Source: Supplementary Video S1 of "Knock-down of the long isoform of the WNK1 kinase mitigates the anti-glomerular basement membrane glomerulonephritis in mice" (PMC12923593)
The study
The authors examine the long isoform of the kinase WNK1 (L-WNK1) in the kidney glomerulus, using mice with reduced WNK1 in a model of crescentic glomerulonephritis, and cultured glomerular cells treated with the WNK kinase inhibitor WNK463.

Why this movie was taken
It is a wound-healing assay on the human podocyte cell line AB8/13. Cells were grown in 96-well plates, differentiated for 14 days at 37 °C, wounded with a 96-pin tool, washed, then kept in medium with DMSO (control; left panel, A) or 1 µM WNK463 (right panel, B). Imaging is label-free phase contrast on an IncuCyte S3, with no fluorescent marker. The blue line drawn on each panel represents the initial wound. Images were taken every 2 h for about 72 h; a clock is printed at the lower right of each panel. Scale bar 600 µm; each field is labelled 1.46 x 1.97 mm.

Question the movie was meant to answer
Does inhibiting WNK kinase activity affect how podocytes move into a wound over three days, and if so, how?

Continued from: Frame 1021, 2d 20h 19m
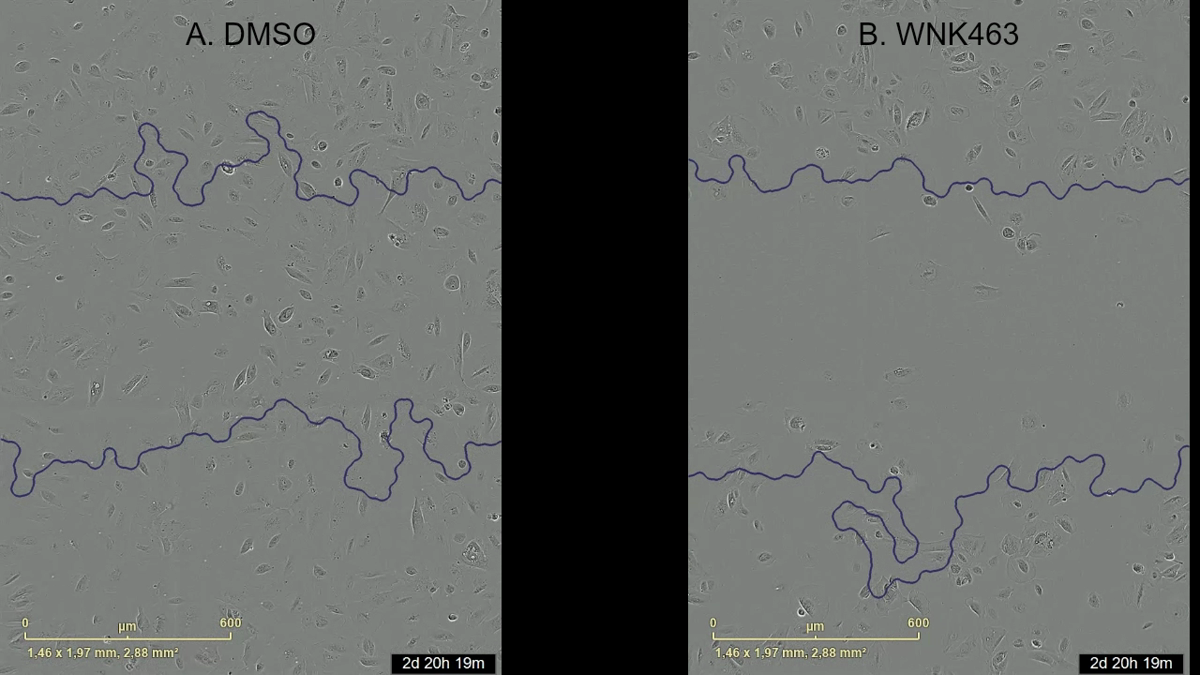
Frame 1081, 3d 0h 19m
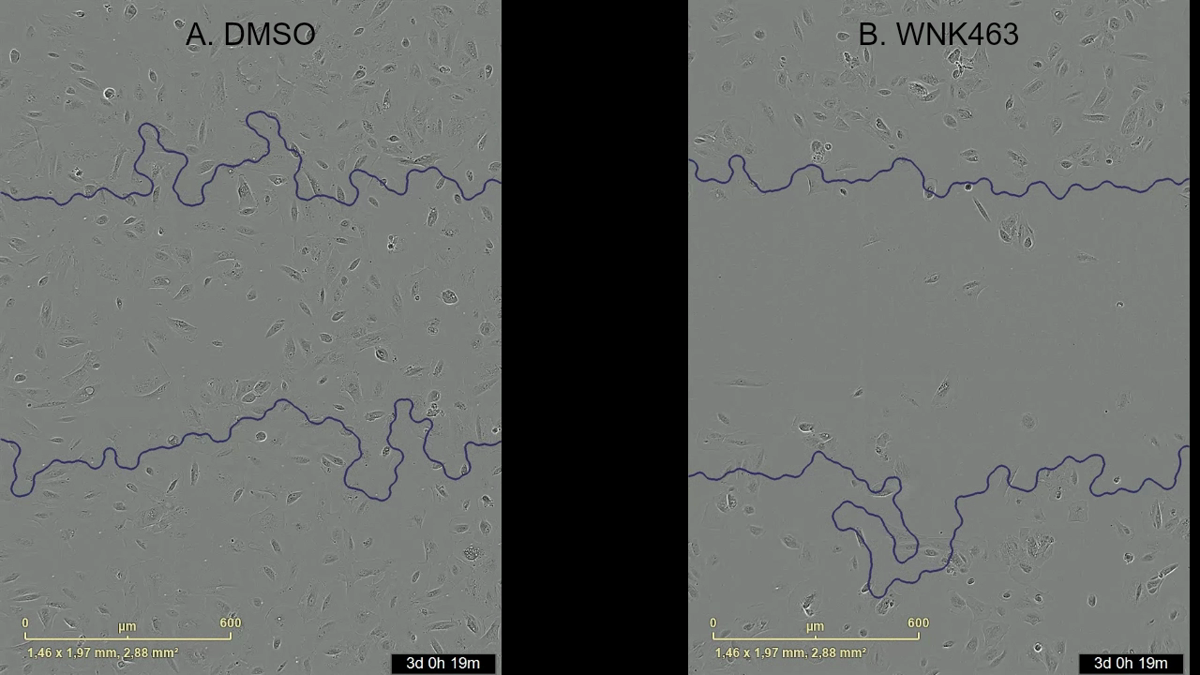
The control podocytes end the assay as a filled but still mobile scatter of single cells. A spindle about 160 µm long formed in the gap at 70 hours and was gone two hours later, as expected when protrusions extend and adhesions release quickly. A few cells are rounded or granular, but no layer has formed.

Among the WNK463-treated podocytes, the lower invader, if followed correctly, still crawled about 75 and then 65 µm in successive two-hour steps, mostly along the wound, and drifted some 50 µm back toward its border. A thin spindle of uncertain origin lies about 260 µm past the lower line, while a small upper group elongates almost in place beside a spindle that has hardly moved since about 16 h. Bright, clumped cells behind the upper edge may be stressed or dying.

After 72 hours, cells cover about 8% of the treated gap and 45% of the control gap. About 60% of treated cells have a cell within 25 µm of their place two hours later, against about 30% of control cells and 2–13% expected by chance. WNK activity therefore probably supports the basic motility of most podocytes as well as their entry, although a few fast cells show it is not indispensable. The wider gap, sparser lower edge, possible toxicity and single field limit that inference, and WNK463 cannot single out WNK1.

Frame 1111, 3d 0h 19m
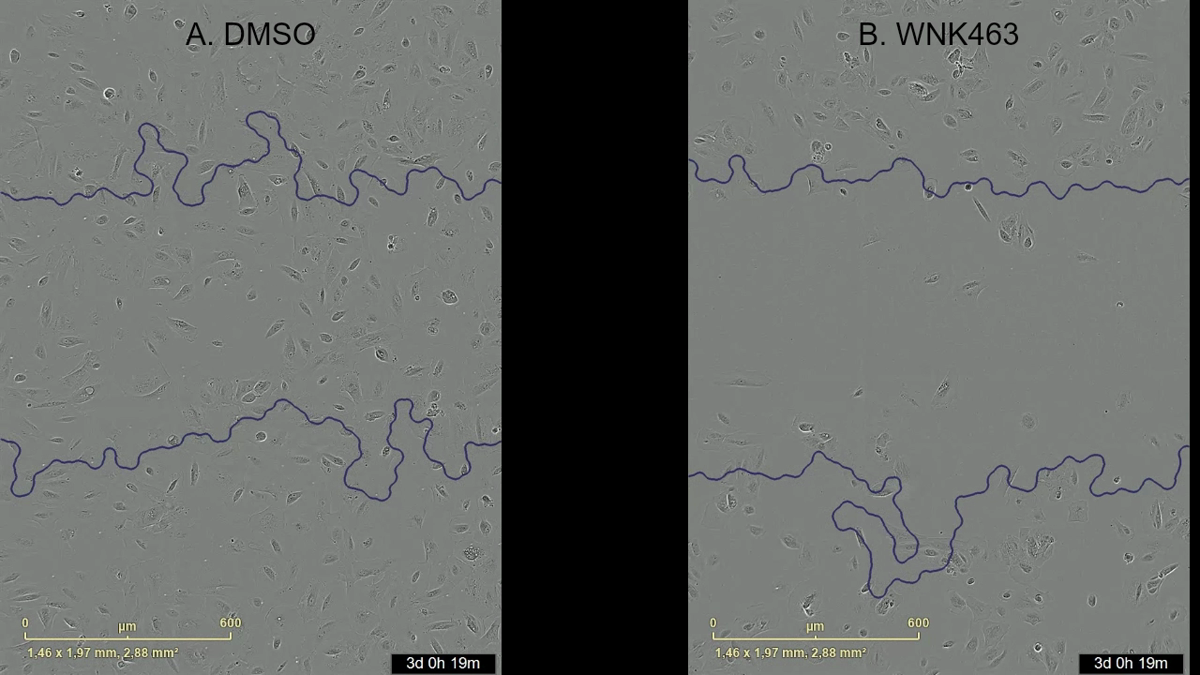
The podocytes show no change in either condition because the clock still reads 3d 0h 19m and every cell keeps its position and shape: this is the final time point held on screen. Cells that had been reshaping between two-hour samples have not stopped moving, so the stillness says nothing about arrest, adhesion or death.

The endpoint therefore stands, with control podocytes scattered through the whole gap and only a few WNK463-treated ones inside theirs. The treated invaders that could be followed over long distances are the most motile cells and do not represent the population, most of which changed place far less than control cells did.

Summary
AB8/13 podocytes closed this wound by single-cell crawling: each extends protrusions, grips the substrate and retracts its rear. Two weeks at 37 °C should have largely stopped division, although the movie cannot exclude it.

Control cells first respread after the scrape (to about 2 h), and a few began crawling at 4–6 h. By 10 h they were entering from both sides, and by 22 h only a strip about 150 µm wide was largely empty. Invaders intermingled by 26 h, occupied the whole gap by 32 h and matched the surrounding density by about 40 h. Throughout, they reshaped, changed direction and sometimes moved back out, without forming a layer.

WNK463-treated cells also changed shape and crawled, with the first clear entries from both sides by 10 h. Cell cover of their gap reached about 7% at 12 h and then stayed at 7–9% for the remaining 60 h, against about 45% in control. A few invaders crawled at 30–50 µm/h in bursts, and one got almost 400 µm in by 32 h. Most treated cells, inside and behind the borders, hardly changed place. The centre was still nearly bare at 72 h.

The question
Answered for this field. WNK463 strongly reduced wound filling without abolishing movement. The contrast begins by about 10 h, is clear at 1d 8h 19m, and persists at 2d 4h 19m and 3d 0h 19m. The main change is a slower population: about 60% of treated cells had a cell within 25 µm of their place two hours later, against about 30% of controls, with 2–13% expected by chance. Few treated cells therefore entered, and several that did moved along the wound or slipped back. The few fast ones are exceptions. This agrees with mouse podocyte scratch assays, in which WNK463 countered FK506-stimulated wound cover (PMC7884762) and a WNK1 inhibitor cut migration more than threefold (PMC12892244). The treated gap was wider and its lower edge sparser, but cells also advanced less past their own lines. One field per condition cannot show reproducibility or mechanism, and WNK463 cannot single out WNK1. Minimal toxicity was reported at 1–20 µM in mouse podocytes (PMC7884762), but it is not excluded over 72 h here.

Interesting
First, treated cells parked. A spindle just inside the upper line moved less than about 15 µm from 16 to 72 h, and several cells beyond the lower line kept within roughly 25 µm of their places for 20 h or more, while most control cells left theirs within 2–4 h. Slow adhesion turnover, weak protrusion or poor rear release could hold them. Confidence is moderate that they are slowed and low on the cause. Paxillin imaging with photobleaching, and WNK1 knockdown with rescue, would test this.

Second, the few fast treated invaders crawled far along the wound beside open space. WNK activity may also help convert a free edge into inward direction. Confidence is low, because controls also wander and few cells were followed. Nuclear labelling and tracking at 10-minute intervals would separate speed, persistence and entry rate.

Third, bright granular clusters recur behind treated borders. They could reflect stress, vacuoles or disturbed volume control. Confidence is low: a large granular cell was already present at time zero, and controls also contain granular cells. Death dyes, volume measurements and drug washout would distinguish these.

